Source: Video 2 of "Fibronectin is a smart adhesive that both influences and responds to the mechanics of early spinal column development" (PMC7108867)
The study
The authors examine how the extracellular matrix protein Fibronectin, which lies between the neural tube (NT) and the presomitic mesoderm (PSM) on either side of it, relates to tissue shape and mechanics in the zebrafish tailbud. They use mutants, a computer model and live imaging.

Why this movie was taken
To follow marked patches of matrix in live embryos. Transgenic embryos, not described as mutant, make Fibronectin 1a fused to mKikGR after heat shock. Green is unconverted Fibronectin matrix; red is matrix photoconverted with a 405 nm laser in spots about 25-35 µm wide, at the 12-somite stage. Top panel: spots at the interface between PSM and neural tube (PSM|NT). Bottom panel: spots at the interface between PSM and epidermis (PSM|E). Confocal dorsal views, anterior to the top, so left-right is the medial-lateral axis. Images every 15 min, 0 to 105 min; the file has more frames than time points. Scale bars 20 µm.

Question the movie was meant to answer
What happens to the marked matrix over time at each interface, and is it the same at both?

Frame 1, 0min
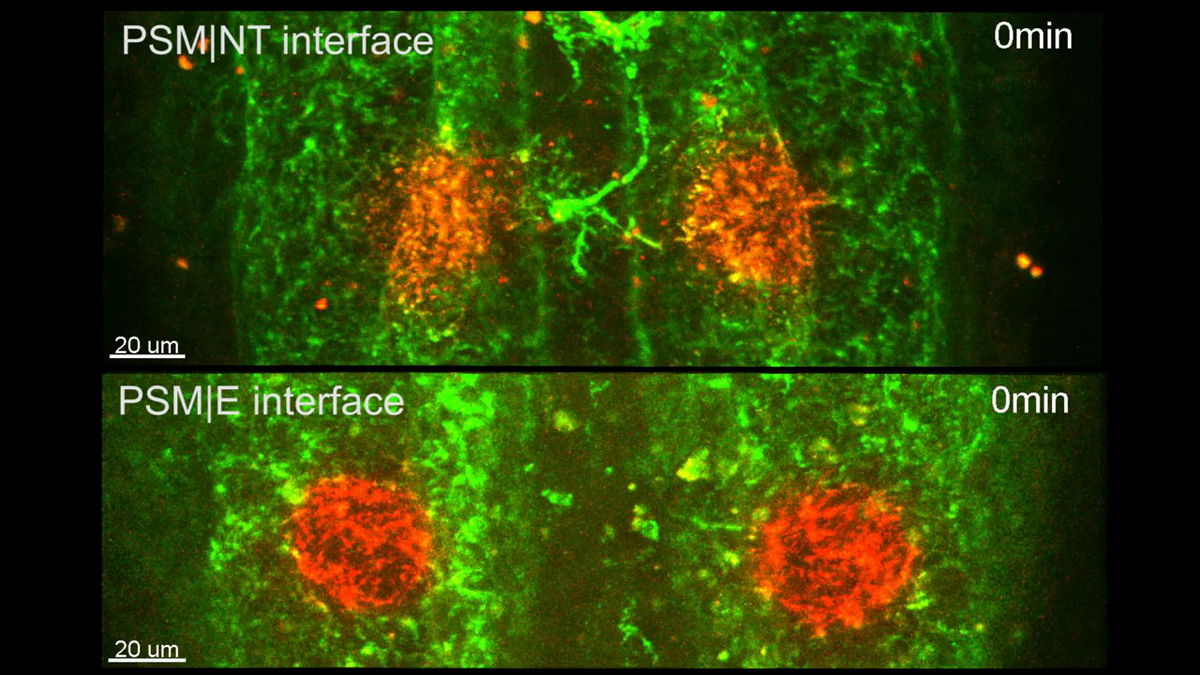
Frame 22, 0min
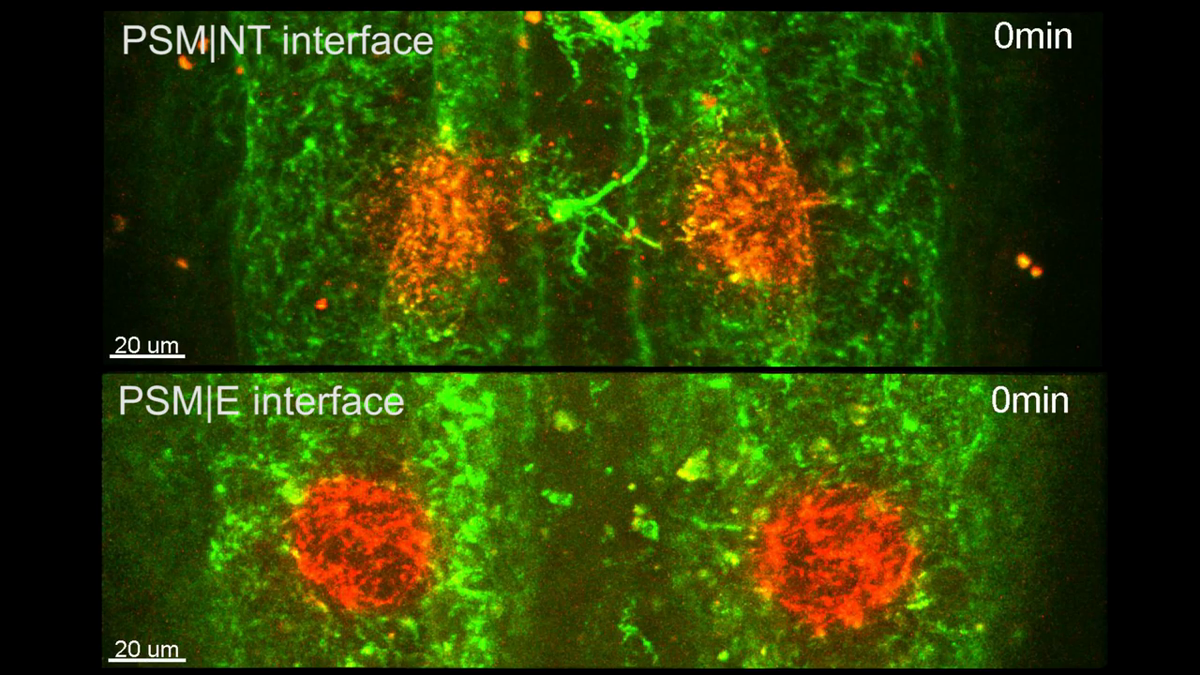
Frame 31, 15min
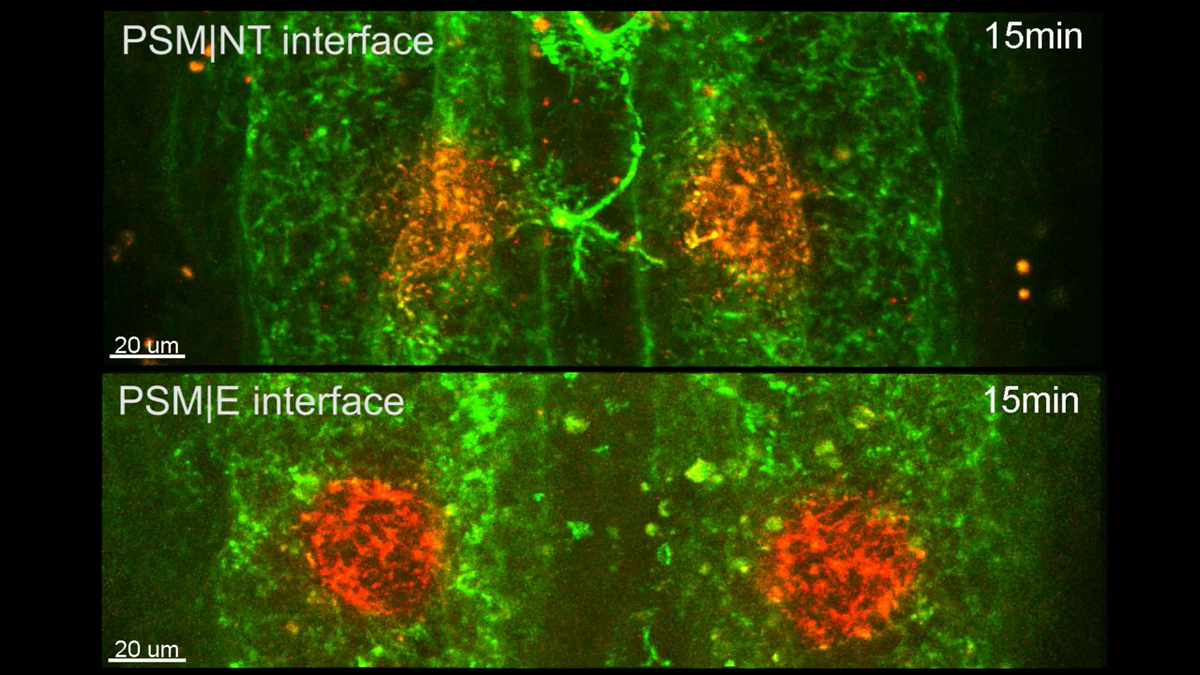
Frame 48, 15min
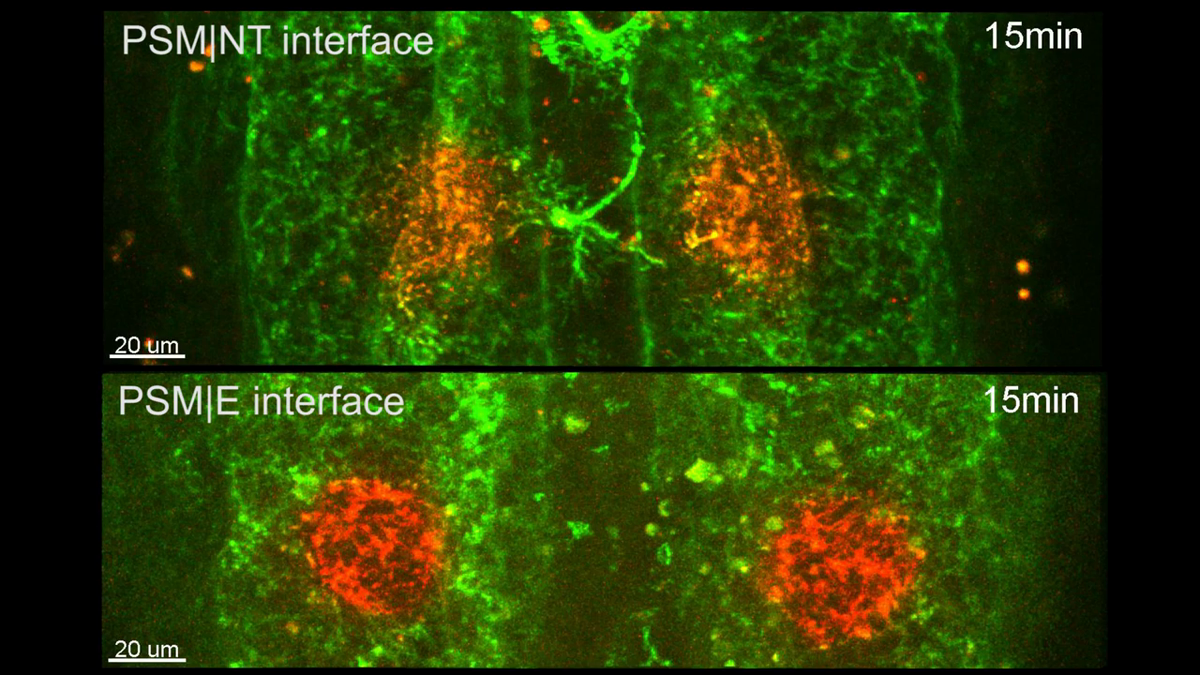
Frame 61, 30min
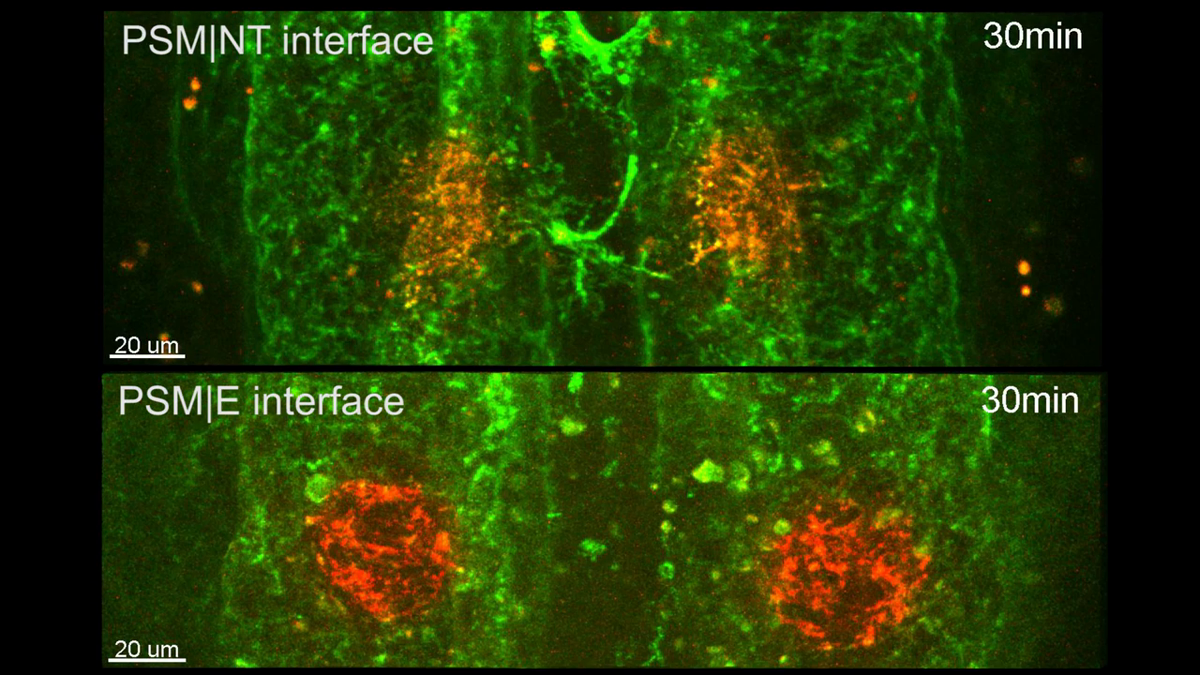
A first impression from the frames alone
Converted and unconverted signal become mixed beside the neural tube but stay more separate beneath the epidermis. Beside the neural tube the marked matrix already overlaps unconverted signal, and the surviving bands become relatively richer in it, especially the right clump at 90-105 min. Beneath the epidermis the surviving strands remain mostly converted, with little unconverted matrix filling the gaps. New Fibronectin may be added to, or packed against, old fibrils mainly beside the neural tube (inference), giving a difference in turnover as well as shape. Lower initial conversion, stacking in depth and bleaching of the converted form are strong alternatives.

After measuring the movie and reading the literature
Colour mixing differs from start, not by turnover
In this one movie the marked matrix beside the neural tube is yellower than that under the skin from the first image, and afterwards all four marked patches drift toward green, proportionally no less under the skin, so a difference in matrix turnover between the two places is not shown.

This is one recording per interface with two patches each, in display-scaled pixels. The tests that would decide turnover, a bleaching control, a pre-conversion image and raw stacks, cannot be run here.

The first reader saw a true colour difference. Beside the neural tube, green in the patch at 0 min is at least as bright as around it (1.32 and 1.04 times) and lies on the same structures as red (correlation about 0.72; near zero after shifting one channel). Under the epidermis the same marking left an almost complete green hole (0.04 and 0.06). The difference is thus present at the start. Weaker conversion of a deep, slanted surface is a likely cause, but untested. It is also visible, unremarked, in Fig 6B-C.

Turnover concerns what changes afterwards. Green per unit red along fibrils rises in 4 of 4 patches: 1.6-1.8 fold beside the neural tube and 2.0-2.6 fold under the epidermis, in 6 of 6 settings. Adding artificial green moved this measure, so it can detect a gain. The absolute rise is larger beside the neural tube in all six settings; that goes the other way, but depends on starting conversion and display gain.

The suggestive right-hand clump beside the neural tube does gain green at nearly steady red (106 to 193 above background). Traced the same way, two of two epidermal clumps do so too (16 to 65 and 22 to 75 from 15 min), so it is not specific. Matches are weak and red is near saturation. The epidermal hole fades as well, mostly because surrounding green dims.

Why all patches drift to green is unsettled. Core red falls to 0.26-0.38 at both interfaces, enough to explain the ratio; the authors thresholded for photobleaching, and red mKikGR bleaches. But local red contrast falls less, and by that correction green per starting red still rises in 3 of 4 patches; by core red it falls in 4 of 4. Red loss alone is therefore not proven, and packing or addition at both interfaces remains possible.

The paper measures shape and direction of red spots only; Video 1 is fixed tissue; Fig 3-supp 1 shows tagged Fibronectin without conversion. The nearest published turnover measurements concern other zebrafish matrix proteins or cultured cells. A difference in turnover between interfaces is not supported by 4 patches, and is not ruled out.

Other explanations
1. New green Fibronectin preferentially at NT (about 8%). For: larger absolute slope rise in 6 of 6 settings; NT right clump 106->193. Against: larger fold at E in 6 of 6 settings; in-patch green contrast fold NT 0.98, 1.33 vs E 1.04, 1.56 (two per group, overlapping); E clumps gain green too.
2. Green added at both interfaces (about 35% as a contributor). For: contrast-corrected slope rises in 3 of 4 patches; clump green rises in 4 of 4. Against: core-red-corrected slope falls in 4 of 4; background subtraction, red saturation, nearby round green cells at E, and focus are uncontrolled. It would not be a difference between interfaces.
3. Chance stacking in depth: shifted images remove the correlation, so it does not explain the 0-min pattern; packing in depth later remains possible.
4. Bleed-through: at most the 0-min E slope of 0.10, too small for NT (0.37-0.38); may explain much of the E correlation at 0 min.
5. Faster loss of marked matrix at NT: integrated red falls to 0.16/0.18 (NT) vs 0.37/0.31 (E), but core loss is similar. Thresholding, rotation and saturation confound it; not established and not excluded.

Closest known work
Nearest: PMC7108867 (opened), same movie; reports narrowing at NT and none at E, does not compare green with red. What is left as new is only the unremarked starting difference and a shared drift to green, neither shown to be biological.
PMC2592542 (opened): mKikGR; 405 nm conversion and red-form bleaching in vitro; same fluorophore, not matrix.
PMC12637571 (opened, preprint): FRAP of zebrafish Laminin, Collagen and Tgfbi; site-dependent turnover of Lamc1; same idea, other proteins.
PMC12633790 (opened): same group, PSM; tagged matrix; no old/new Fibronectin comparison in the passages read.
PMC3556133 (opened): biotin-Fibronectin pulse-chase in endothelial cells over 8-24 h.
PMC7360794 (opened): visible light inhibits Fibronectin fibrillogenesis in vitro; a possible confound in converted spots.
Nine searches; none of the results returned reports this interface difference. (My first draft said ten; nine is correct.)

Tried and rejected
- First segmentation caught the on-screen label in the left E patch late (75, 105 min) and shrank to one clump in the right patches; late rows discarded, replaced by checks.
- First E slope (0.14-0.16) included round green cells; excluding them gave 0.10.
- My earlier account of the NT right clump (107->236 at flat red) as packing peculiar to that side: withdrawn as specific after the same tracing found green gain in both E clumps.
- E left clump at 0 min not used: match 0.35 and position jump. E right at 0 min (green 5 above background) set aside too, to use the same start.
- Debris as a bleaching standard: partly saturated, unknown nature.
- Integrated red as turnover: confounded by threshold and saturation.
- Random depth overlap: rejected by shifted images.

